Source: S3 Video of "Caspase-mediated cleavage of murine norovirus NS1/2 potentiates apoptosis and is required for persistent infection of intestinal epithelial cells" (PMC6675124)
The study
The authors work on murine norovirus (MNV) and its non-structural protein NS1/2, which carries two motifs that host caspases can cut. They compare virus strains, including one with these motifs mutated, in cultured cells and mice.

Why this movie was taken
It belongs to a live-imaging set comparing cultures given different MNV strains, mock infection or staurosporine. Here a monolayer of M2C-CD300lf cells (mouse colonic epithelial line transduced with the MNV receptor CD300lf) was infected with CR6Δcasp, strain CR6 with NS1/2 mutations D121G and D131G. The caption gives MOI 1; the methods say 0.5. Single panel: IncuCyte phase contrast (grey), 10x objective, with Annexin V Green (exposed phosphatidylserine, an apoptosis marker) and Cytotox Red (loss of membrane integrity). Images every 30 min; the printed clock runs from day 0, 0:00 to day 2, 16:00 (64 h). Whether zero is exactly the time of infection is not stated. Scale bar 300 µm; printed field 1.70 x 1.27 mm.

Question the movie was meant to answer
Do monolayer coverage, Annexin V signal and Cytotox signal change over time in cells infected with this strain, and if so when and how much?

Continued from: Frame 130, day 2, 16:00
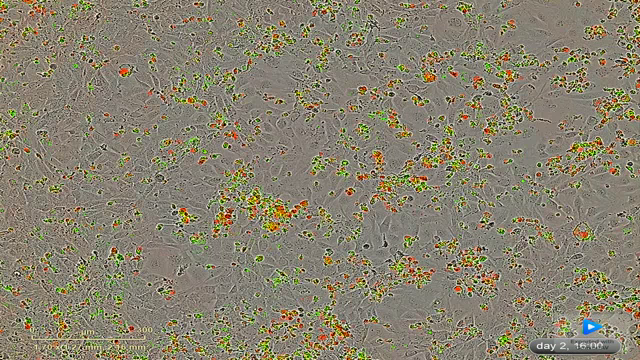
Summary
MNV enters these colonic epithelial cells through CD300lf; known apoptosis contracts cells, exposes phosphatidylserine to Annexin V and, without clearance, ends in membrane rupture that admits Cytotox. The sheet began nearly continuous, with about a dozen Cytotox-positive bodies, and deaths stayed scattered until about 17 h. Death accelerated after about 20 h. From about 29 h (day 1, 5:00), neighbouring cells collapsed in groups, and these foci enlarged and merged. Many cells blebbed or contracted unlabelled, usually bound Annexin V within about 0.5 to 2 h, and then often became double-labelled, favouring apoptosis with secondary necrosis. Others took up Cytotox first or with little Annexin V, leaving a lytic route open. Annexin V stopped rising at about 38 h and Cytotox at about 48 h; after that, roughly a third of labelled bodies were replaced every 4 to 5 h, so fading and detachment balanced new death. Broad, thin cells kept the surface covered between foci, and a few probably divided late. Infection was unlabelled, but a parallel mock culture kept only about a dozen or fewer Cytotox-positive bodies, so virus-driven killing is likely.

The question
Annexin V and Cytotox signals both clearly increase. Labelled bodies number about 20 at 8:30 and 24 at 17 h, 85 at day 0, 23:30, 118 at day 1, 6:30, 219 at 11:30, 300 at 18:30 and 333 at 22:00, then stay near 300 to 330 to 64 h. Cytotox-positive bodies go from 13 at 17 h to about 258 at day 1, 22:00; Annexin V area peaks near 2% of the field at about 38 h and declines slightly. These counts understate cumulative death, because corpses fade or leave. The early edge-weighted Annexin V haze is probably background. Coverage shows no measurable opening: featureless bare area stays below 0.5% after the first hours, and apparent smooth patches usually contain nuclei. Cells are lost, but survivors cover the space. In the parallel unmutated CR6 culture, bodies already number 250 at day 1, 3:30 (102 here), and bare area reaches about 10% by the end. One field per strain cannot establish that the mutations cause this difference.

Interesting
1. Death is focal, with neighbours collapsing together from day 1, 5:00. This could mean local virus spread, death signals or shared infection timing. The clustering is clear, its cause uncertain. Test with a viral antigen or RNA reporter, neutralising antibody added after entry, and spatial statistics against mock.

2. Broad, flat cells survive beside corpses and keep the surface covered, and a few rounded cells respread late. Survivors may be uninfected, resistant or persistently infected. Survival is clear; enlargement and division are probable. Test with nuclear and membrane reporters, CD300lf staining, viral RNA detection and reinfection of survivors.

3. Label order varies. Some cells held Annexin V without Cytotox for hours, others ruptured within one or two frames of contraction, and one carried both labels, then lost Cytotox and stayed Annexin V-positive for at least 9 h. Cytotox also fades from corpses in the staurosporine culture, so Annexin V alone does not prove an intact membrane. Cells may die by several routes or speeds; in macrophages, blocking caspases turns MNV-induced apoptosis into necrosis (PMC2753316). Test with faster imaging, a caspase-3 reporter, caspase inhibition, and gasdermin or MLKL loss.

